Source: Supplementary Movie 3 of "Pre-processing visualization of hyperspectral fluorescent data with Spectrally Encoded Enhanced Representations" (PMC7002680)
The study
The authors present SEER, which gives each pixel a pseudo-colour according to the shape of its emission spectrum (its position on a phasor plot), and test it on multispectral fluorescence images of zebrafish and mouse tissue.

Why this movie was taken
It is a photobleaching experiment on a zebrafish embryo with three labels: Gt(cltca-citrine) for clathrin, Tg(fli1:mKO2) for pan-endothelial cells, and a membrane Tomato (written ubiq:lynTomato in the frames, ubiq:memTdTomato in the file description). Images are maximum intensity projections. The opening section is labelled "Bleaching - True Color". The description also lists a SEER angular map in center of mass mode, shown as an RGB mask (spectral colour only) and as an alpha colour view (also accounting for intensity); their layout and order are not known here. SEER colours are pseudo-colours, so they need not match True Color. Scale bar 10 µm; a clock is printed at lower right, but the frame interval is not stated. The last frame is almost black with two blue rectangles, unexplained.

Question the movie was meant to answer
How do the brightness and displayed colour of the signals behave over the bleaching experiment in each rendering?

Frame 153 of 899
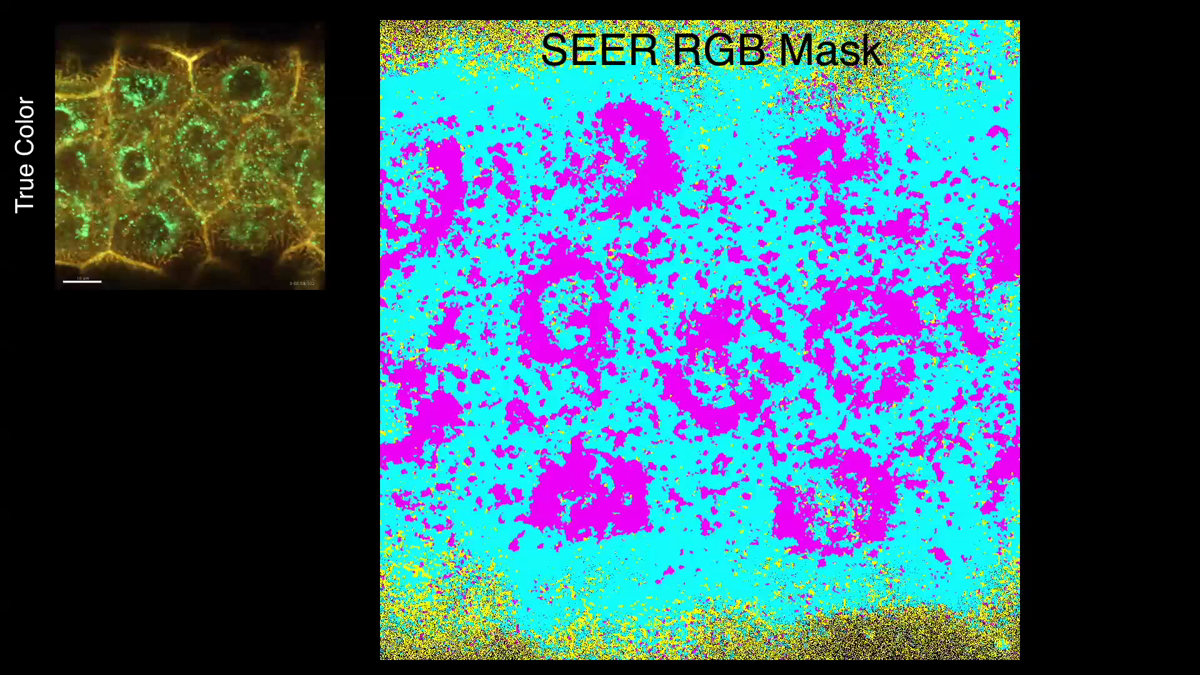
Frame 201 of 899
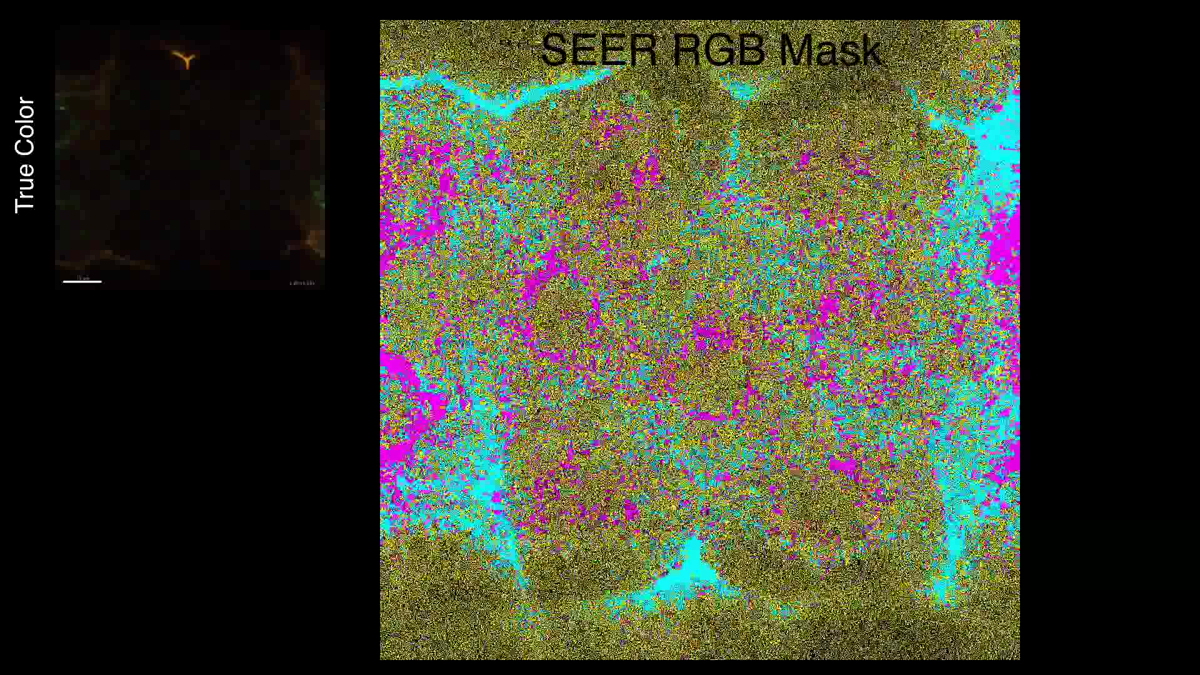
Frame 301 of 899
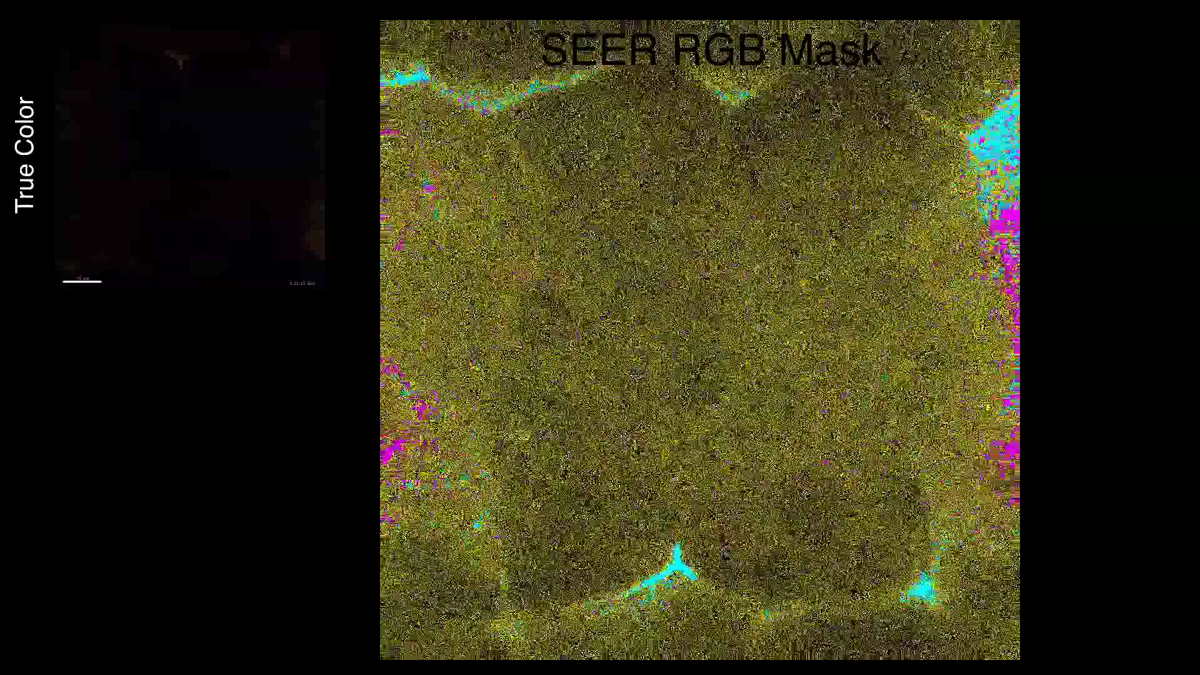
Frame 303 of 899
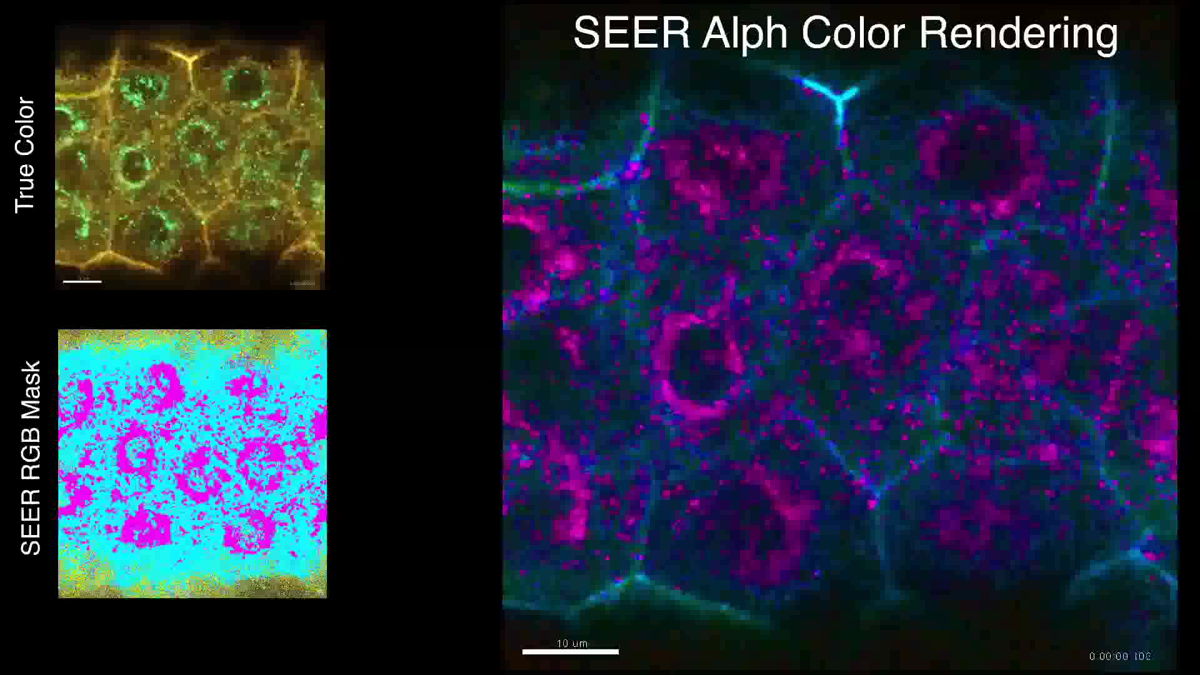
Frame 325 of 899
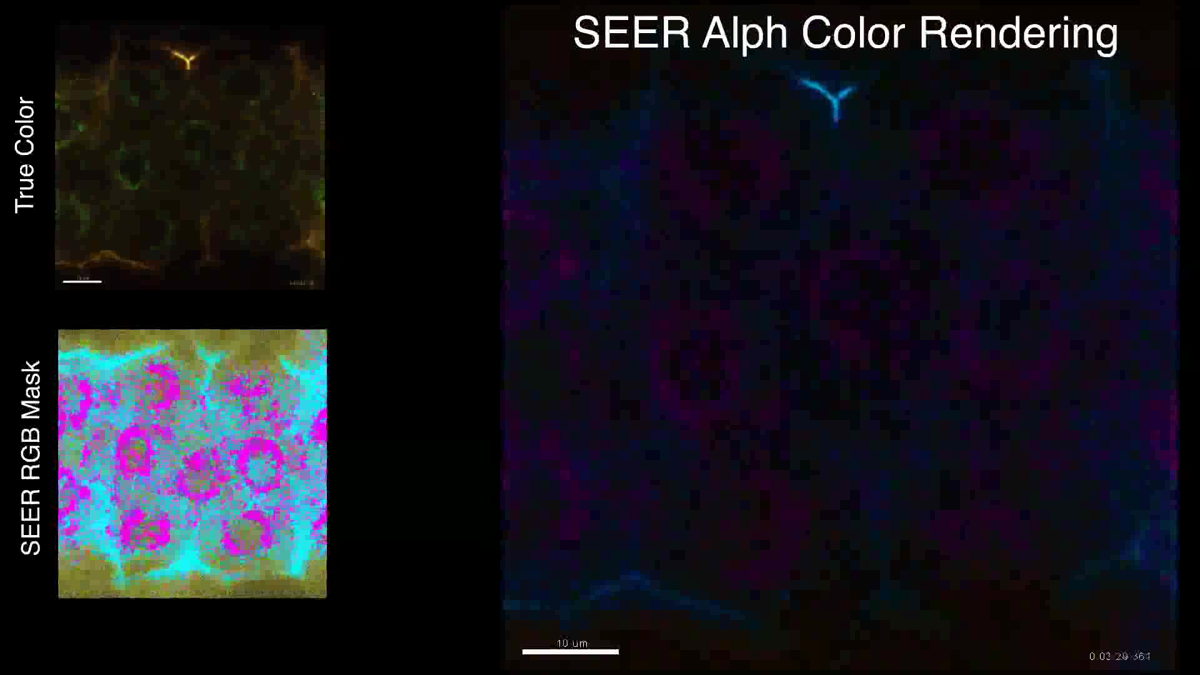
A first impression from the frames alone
Bleaching survival is bounded by cell borders for both labels, a FLIP-like pattern. Seen: Lyn-Tomato class survives across the surface of the laterally cut cells and stops sharply along their borders with enclosed neighbours, which have already turned to speckle. Clathrin-citrine also survives longest in those laterally cut cells. Later, the darker exhausted region ends partly along the same borders. Established: cytosolic proteins exchange within a cell, and inner-leaflet lipid-anchored proteins diffuse along one cell's membrane but do not cross to the next cell. Inference: a smooth light-dose gradient should not stop at a cell border, so resupply from the unscanned part of each cut cell is a good candidate for both a membrane and a coat protein. If so, this bleaching demonstration also holds a FLIP-type record of protein mobility in skin cells. Cell-specific expression, depth, or drift of less-exposed tissue into the right side could also produce it.

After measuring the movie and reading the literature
Skin cells half outside bleaching field stay brighter
In one zebrafish embryo whose skin was bleached by repeated scanning, all seven measured cell regions cut by the sides of the scan kept about twice the membrane fluorescence of eight fully scanned neighbours, and at five of six border stretches tested the difference ended at the cell border; resupply from the unscanned part of each cell is the likely but untested cause.

What could not be tested comes first. There is no dark pause, nothing outside the scan was imaged, dose and depth are unmapped, and there is one embryo. Resupply is therefore an inference. One of six border stretches tested also came out against it.

The skin was scanned repeatedly with strong light and went dark. Cells lying wholly inside the square darkened most. All seven measured regions of cells running out through the left or right side kept more membrane Tomato than all eight enclosed regions: a median 23% of the start against 12% at frames 41-59, and 13% against 6% at frames 73-103, the last by a hair at the extremes (0.089 vs 0.088). Starting brightness differed only by about 10%.

Where does the difference end? Using borders traced mainly from the early, bright frames, the residual fraction drops 1.6- to 2.6-fold within 0.5-1.5 um of the border at five of six stretches, more than at any pseudo-border 4 um or more away. Two borders between enclosed cells show no such drop. The lower-left border shows none either. So the border claim covers four of seven cut regions, fails in one and is untested in two.

Enclosed cells are not identical: the two nearest the right edge keep most, and residual tends to fall with distance from the edge (rho -0.67, p 0.07). A weak light gradient or drift probably adds to the pattern. Drift is 2-2.5 um leftward, which could help the right side but not the left.

A smooth light gradient does not by itself predict steps at cell borders. The simplest reading, about 70%, is that unbleached Tomato keeps arriving from the unscanned part of the same cell. A simple model gives near-level profiles at about 0.3 um2/s or faster; a comparable anchor in zebrafish skin has a fast fraction near 1 um2/s. But the model predicts twice the residue seen, and layer differences remain possible.

The clathrin half is narrower. Rings in five of five cut cells outlast seven of seven enclosed rings, but in all five the side facing the scan edge survives better, though only slightly in one, and no clear citrine excess reaches the border after a rough bleed-through correction. It is graded, not border-limited.

The source paper prints frames showing surviving edges (Supplementary Fig. 26c-e) but does not describe them in text, legend or review. Cell-bounded loss with a spared neighbour is known from FLIP (PMC3557157). What is left is a new instance, in embryonic skin, of a known effect. The decisive test is to bleach half of one cell and all of another, image beyond the bleach area, and include a dark pause.

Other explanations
1) Cell-specific photostability, or a different depth or layer getting less bleaching light (14%). For: single z plane on curved tissue; very bright lower-right corner. Against: 7 of 7 cut vs 0 of 8 enclosed would have to coincide.
2) Smooth light-dose or out-of-focus dose fall-off at the scan edge (8% as main cause for Tomato; likely a minor contributor). For: rho=-0.67 (p=0.07) and brighter near halves in enclosed cells, no step at lower left. Against: step at early border in 5 of 6 stretches, none at control borders. For citrine it stays a main rival (about 35%), since all 5 rings are graded from the edge.
3) Brighter expression in cut cells (4%). For: slightly higher start, p=0.054. Against: about 10% difference cannot give a 2-fold residual fraction.
4) Drift of less exposed tissue into the right side (3% as main cause). For: 2-2.5 um leftward; right cells retain more than left. Against: left side also affected, right retention extends about 8 um.
5) SEER threshold or compression (1%): raw red intensity shows it; late compression bands exist but are mostly in the dark centre.

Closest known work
Nearest, opened: PMC3557157, quantitative FLIP in cultured cells. Same: repeated bleaching of part of a cell depletes that cell, an unhit neighbour stays constant, and diffusion vs bleach rate sets the profile. Different: deliberate spot, soluble eGFP, one cell. Left as new: the same cell-bounded behaviour for a membrane label in embryonic skin under whole-field bleaching, where cut cells outlast enclosed ones. PMC8891639 (opened): H-Ras and its lipid anchor diffuse in zebrafish epidermis (fast D0 0.71-1.10 um2/s); same tissue, single-molecule method, 2 dpf, no cell-border bleaching test. PMC5780497 and PMC10228504 (not opened, abstracts): FLIP model on segmented cells; gap-junction communication in epithelia. Ten searches of openly licensed titles/abstracts found no report of this pattern; that is a limited search.

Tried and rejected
Dynamic-programming border match failed on the right below row 200; simple early ridges plus pseudo-border controls replaced it. Against a straight vertical line, the late path's median offset was no better for the early border, because of a 5-8 px systematic shift. Sigmoid-vs-exponential fits dropped as circular. Earlier statement that enclosed cells show no dependence on edge distance withdrawn. Unmixed citrine goes negative late, so mask rings were used. Left/right differences not read as reservoir size, because drift favours the right.

